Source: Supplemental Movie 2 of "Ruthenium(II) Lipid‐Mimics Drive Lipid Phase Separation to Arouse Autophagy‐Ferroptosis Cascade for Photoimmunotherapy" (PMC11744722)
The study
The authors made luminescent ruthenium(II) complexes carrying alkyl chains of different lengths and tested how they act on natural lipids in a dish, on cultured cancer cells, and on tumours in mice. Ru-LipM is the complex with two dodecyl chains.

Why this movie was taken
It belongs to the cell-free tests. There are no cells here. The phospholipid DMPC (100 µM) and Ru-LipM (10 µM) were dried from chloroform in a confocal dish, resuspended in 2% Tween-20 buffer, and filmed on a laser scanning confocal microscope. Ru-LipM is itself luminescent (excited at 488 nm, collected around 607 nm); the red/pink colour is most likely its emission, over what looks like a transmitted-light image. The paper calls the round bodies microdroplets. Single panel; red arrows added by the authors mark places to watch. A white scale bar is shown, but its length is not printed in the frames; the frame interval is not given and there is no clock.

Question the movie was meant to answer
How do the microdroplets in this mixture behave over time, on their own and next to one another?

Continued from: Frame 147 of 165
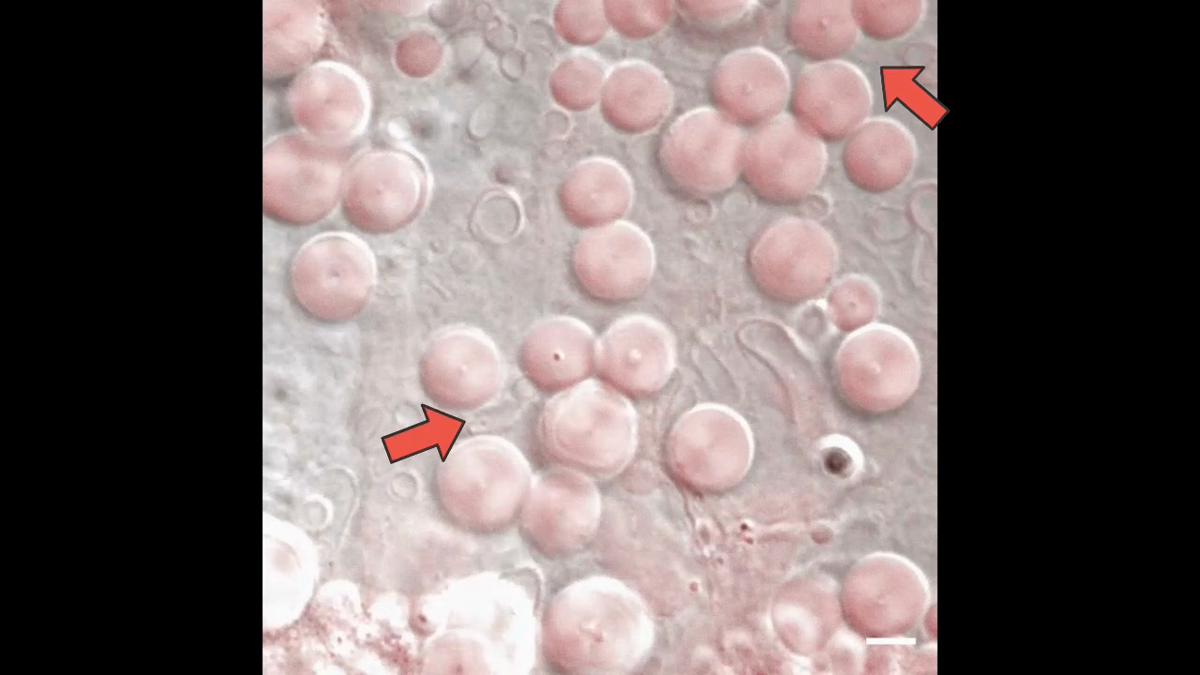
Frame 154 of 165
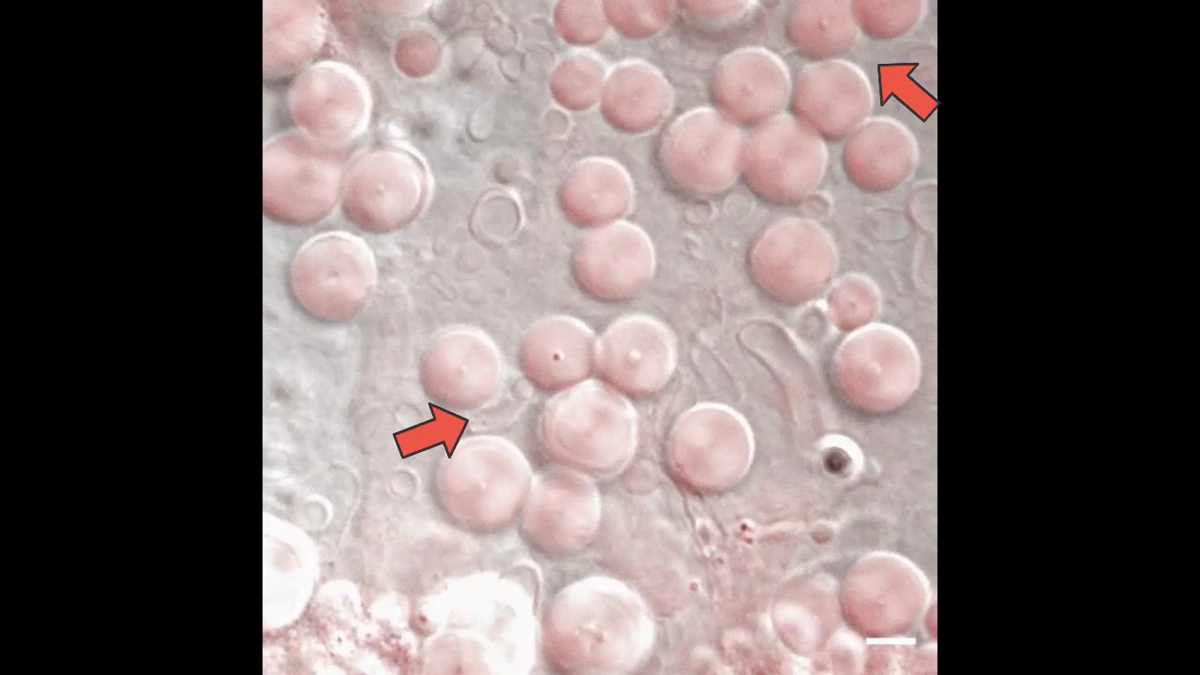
The thin-walled vesicles shift slightly again in one step while the emissive microdroplets hold their contacts. The middle small vesicle beneath the upper cluster is a little clearer at the same site. A vesicle that fades and sharpens in place is more likely to be moving in height than dissolving in Tween-20.

Neither marked microdroplet returns, and nothing emissive refills either site. If a height shift alone had hidden them, they might have reappeared too, so their continued absence modestly favours real loss of lipid and Ru-LipM from those sites. Most isolated droplets have kept widening and are now about 4–7% wider than at the start. They touch no visible partner, so growth here does not need contact: material or water probably reaches them through the fluid, or they flatten on the glass. The surviving pairs open no visible neck, and the small droplet beside the dark vesicle keeps its size.

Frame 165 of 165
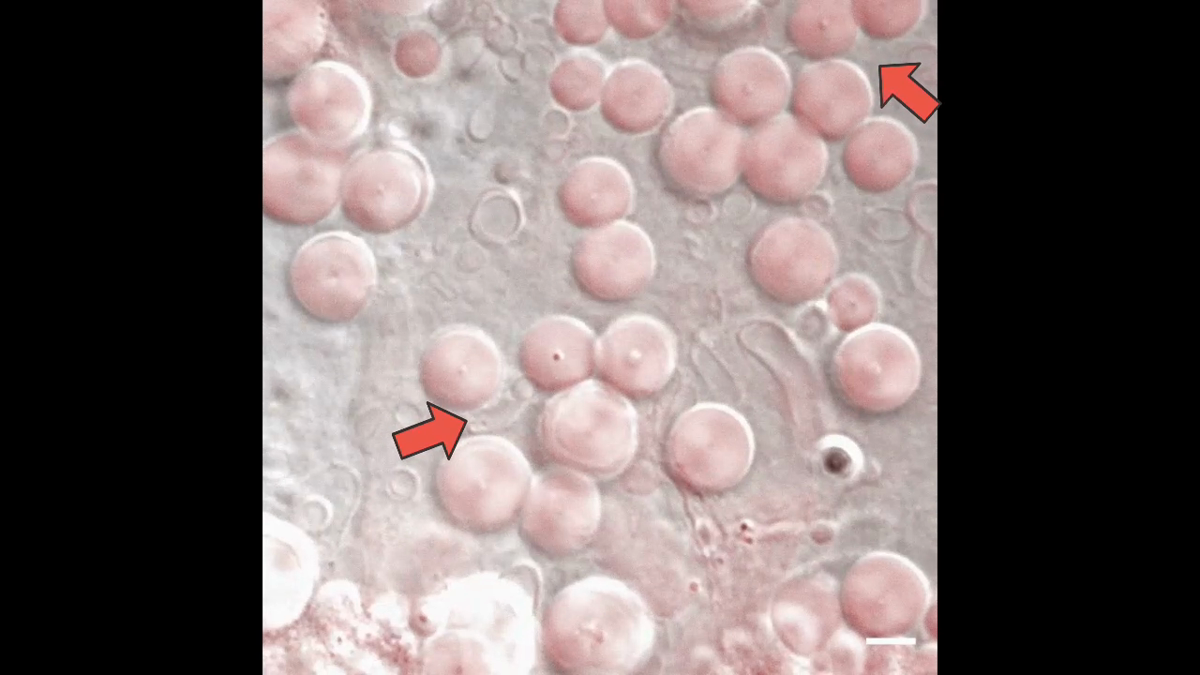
The system did not visibly change over this last interval. The surviving microdroplets keep their sizes and contacts, both sites where marked droplets were lost stay free of emissive bodies, and even the small floppy vesicles beneath the upper cluster hold identical outlines. This is probably one held image again, so it does not show that the mixture has reached equilibrium.

Across the whole movie, two droplets not much smaller than their neighbours shrank and disappeared, the lower one over most of the recording and the upper one within the last steps before its loss. The upper droplet of the central stacked pair also narrowed by about a tenth. Nearly all other measurable droplets, touching or isolated, became slightly wider, so coarsening and a general growth or spreading seem to run together.

The likeliest account of the losses is that lipid and Ru-LipM drained into neighbours once a contact let material through, driven by higher internal pressure. In cells, directed flow from a smaller to a larger lipid droplet across a contact is known, but it needs the protein Cidec (PMC9989828). Direct merger, ripening through Tween-20 micelles or movement in depth remains possible here, because no neck was seen and no neighbour clearly gained the lost volume. The small droplet beside the dark vesicle survives to the end, so small size and close contact are not sufficient for loss.

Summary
DMPC and Ru-LipM assemble without cells or energy into dense, emissive microdroplets beside thin-walled vesicles that emit little. Surface tension and exchange of material should drive any change. The movie contains only eleven recorded images, each held for about 15 frames, so the quiet stretches say nothing about arrest, and no real time scale is given.

Compared image by image, the lower marked droplet shrinks through most of the movie: about a tenth narrower by frame 34, a fifth by 64, more than a quarter by 79 and more than a third by 94, when about a quarter of its volume remains if it is a sphere. The upper one is nearly constant to frame 87 and a quarter narrower at 94. Both are lost as separate bodies by frame 109. They began only slightly smaller than their neighbours.

Nearly all other measurable droplets widen slowly and steadily, by about 0.5–0.7% per recorded image. By frame 165 most isolated droplets are 4–7% wider, a volume gain of roughly 10–20% if they are spheres. The neighbours of the lost droplets gain no more than this, but they slide or extend into the gaps. Pressure-driven transfer is the likeliest cause of the losses, but it is unproven.

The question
The movie answers partly. Isolated droplets persist from frame 1 to 165 and become slightly wider, including the small one. Most touching droplets also persist as separate bodies. Two that touch larger droplets shrink and disappear (frames 1, 34, 64, 79, 94 and 109), and neighbours then move into their places (94, 109, 124, 139). The progressive loss resembles ripening, or draining into neighbours, more than sudden coalescence of whole droplets.

The route is not shown. No neck is visible, the final loss falls between recorded images, no neighbour clearly gains the lost volume, and movement in depth is not excluded.

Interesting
1. Isolated droplets grow as well. Their widening seems more than the two lost droplets could supply, so another source is needed: residual film, vesicles, detergent or water, unless they only flatten on the glass. Ru-LipM emission at their centres falls little, which argues weakly against dilution by water alone. The widening is clear; the cause is a guess. In the paper's other movie, round bodies emerge from a spread film and enlarge, so a film reservoir is plausible, although its composition was not checked. Timed z-stacks would separate growth from flattening.

2. Size does not predict loss. The isolated small droplet and the one beside the dark vesicle survive to frame 165, although both are smaller than the marked droplets were at the start. Composition, charge or a detergent coat may set stability. Labelled DMPC and Ru-LipM emission, measured per droplet while Tween-20 and salt are varied, would test this.

3. A third droplet may be draining. The central stacked pair starts nearly equal, but by frame 165 the upper droplet is about a tenth narrower while the lower one is wider by a few percent. The narrowing is clear, and was already about 4% by frame 64; transfer to the partner is not shown, because the partner gains no more than isolated droplets. Photobleaching one partner would show whether they exchange material.

4. Ru-LipM emission stays unequal between droplets and vesicles, even where they appear to touch, suggesting coexisting phases. Moderately sure; emission could also be quenched or simply weak in thin walls. Polarised light, X-ray scattering and lifetime imaging could test this.

